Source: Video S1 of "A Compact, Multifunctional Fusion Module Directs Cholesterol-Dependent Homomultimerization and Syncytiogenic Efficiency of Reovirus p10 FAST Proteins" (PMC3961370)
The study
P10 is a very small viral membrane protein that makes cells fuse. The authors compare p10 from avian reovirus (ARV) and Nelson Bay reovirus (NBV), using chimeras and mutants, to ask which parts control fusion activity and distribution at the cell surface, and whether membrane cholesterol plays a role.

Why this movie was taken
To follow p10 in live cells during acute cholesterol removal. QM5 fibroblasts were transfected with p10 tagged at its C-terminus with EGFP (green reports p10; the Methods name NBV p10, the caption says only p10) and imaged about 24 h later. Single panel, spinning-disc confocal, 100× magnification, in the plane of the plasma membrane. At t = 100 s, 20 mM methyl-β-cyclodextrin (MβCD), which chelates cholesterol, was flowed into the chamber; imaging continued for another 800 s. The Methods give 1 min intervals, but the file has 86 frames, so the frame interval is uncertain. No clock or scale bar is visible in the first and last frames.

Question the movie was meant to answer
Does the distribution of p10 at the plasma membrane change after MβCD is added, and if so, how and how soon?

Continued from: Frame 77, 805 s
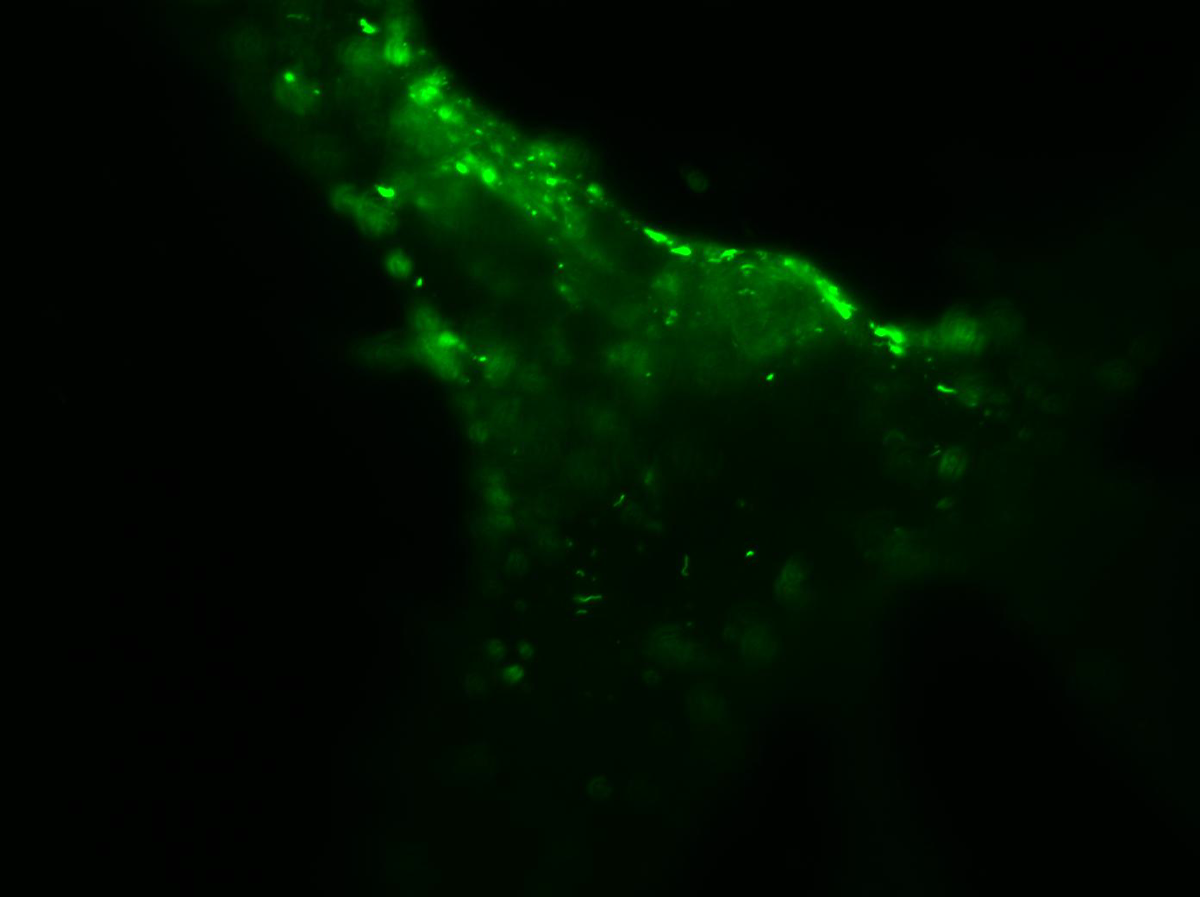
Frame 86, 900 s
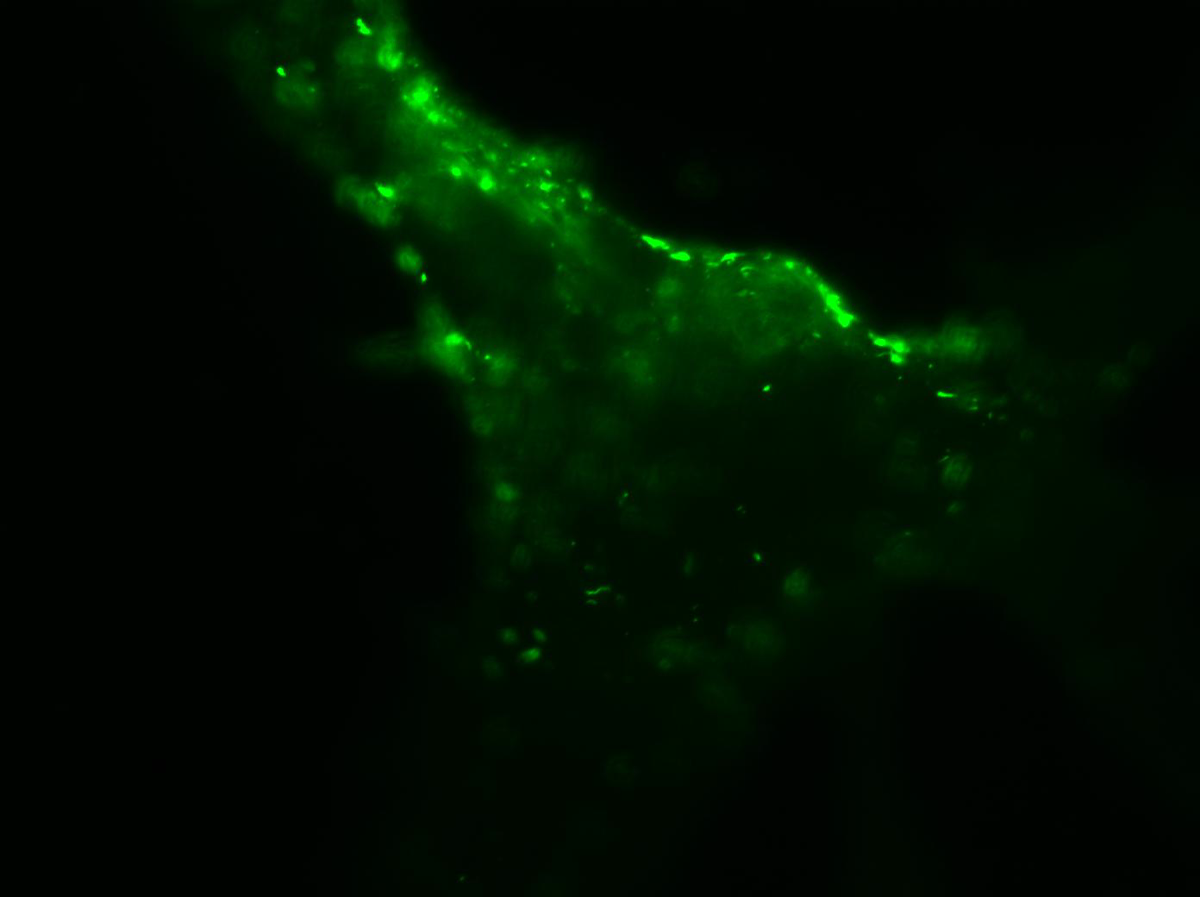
By 900 s, about 13 minutes after nominal MβCD addition, the cell is still drawing in from opposite sides, and much of its p10 remains in bright assemblies. The upper margin retreats inward with its clusters, now clearly including the punctum beside the mesh-like patch. Clusters along the concave edge shift inward, and a lower-surface group moves up toward them, fastest near the end.

On the flat surface, p10 becomes less distinct. One rod fades to faint spots, its neighbour softens into a dim smear, and several small puncta near the cell's centre weaken, while the forked pair persists but tilts. The moving lower-surface group becomes more compact at the same time, and the total p10-EGFP signal does not fall. Defocus as the cell changes height therefore explains most of this better than bleaching, though local disassembly of single clusters is not excluded.

Overall, p10's pattern does change, through gradual marginal crowding and loss of sharp flat-surface assemblies rather than abrupt, cell-wide dispersal. The retraction starts within about a minute of the nominal addition, after a central margin that had been still, so it could be a response to MβCD or to the flow itself. Without a vehicle-treated cell, neither change can be assigned to cholesterol loss.

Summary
P10, a small viral membrane protein, drives cell fusion, probably helped by local concentration. At 0 s, p10-EGFP in this QM5 cell forms sharp puncta and flexible rods, crowded along one arm and margin and sparser elsewhere. Rods bend and move before MβCD, so their mobility is not a drug response.

Between 74 and 95 s, just before the nominal addition, many flat-surface puncta become broad, dim spots while marginal assemblies sharpen. This pauses until about 140–150 s. Then blurring resumes and the central upper margin, still until then, starts to draw inward; by 233 s most flat-surface puncta are broad. The margin's p10 crowds into thicker bodies from about 286 s, and the opposite edge and lower-surface clusters move toward it. By 900 s both sides have retreated by roughly two long-rod lengths. p10 remains bright along the retracted margin, with few sharp rods and puncta on the flat surface. The cell therefore changes shape while p10 loses much of its sharp surface pattern but is not uniformly dispersed.

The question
Partly. The pattern of p10 does change: sharp assemblies number about 430 at 0 s, 306 at 95 s, 234 at 233 s and 110 at 900 s, while marginal p10 persists and crowds. The first drop slightly precedes the nominal addition and coincides with a field-wide dimming, so it probably marks fluid entering. The second begins with cell retraction, about 40–50 s after the nominal addition, and continues for minutes.

The loss need not be dispersal. Early on, isolated spots widen while keeping much of their signal, others sharpen, and signal between clusters does not rise, which points to a shift in focus or cell height. Total signal does not fall, which argues against bleaching. p10 multimers are reported to assemble reversibly and need cholesterol (PMC7412057), so dissolution is plausible but is not resolved here; multimers could also come apart within clusters that stay visible. Untreated and vehicle-flow cells, z-stacks and a membrane marker are needed. Timing is provisional because the frame interval is uncertain.

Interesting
1. The cell draws in from opposite sides, starting about 140–150 s at the upper margin. Cholesterol loss may alter membrane tension, which MβCD raised in cardiomyocytes (PMC5335656), or cortical actin, though acute MβCD left total F-actin unchanged in CHO cells (PMC9096963). I am sure of the movement, fairly sure of its onset, not of its cause. Image actin and a membrane dye with MβCD, cholesterol-loaded MβCD or buffer alone, and with a myosin inhibitor.

2. p10 rods bend, turn and temporarily touch, before and after MβCD; one pair does so between 572 and 805 s. They could be p10-lined tubules or folds rather than flat clusters. Their flexibility is clear, their structure is a guess. Correlative electron microscopy, or a surface-only dye that reaches open folds, would test it.

3. Marginal p10 stays bright while flat-surface p10 loses its sharpness (74–900 s). The margin may hold more stable clusters, or simply stacked, compressed membrane in better focus, which I favour. Z-stacks, and photobleaching recovery in both regions with a membrane marker to normalise p10 to membrane amount, would separate these.

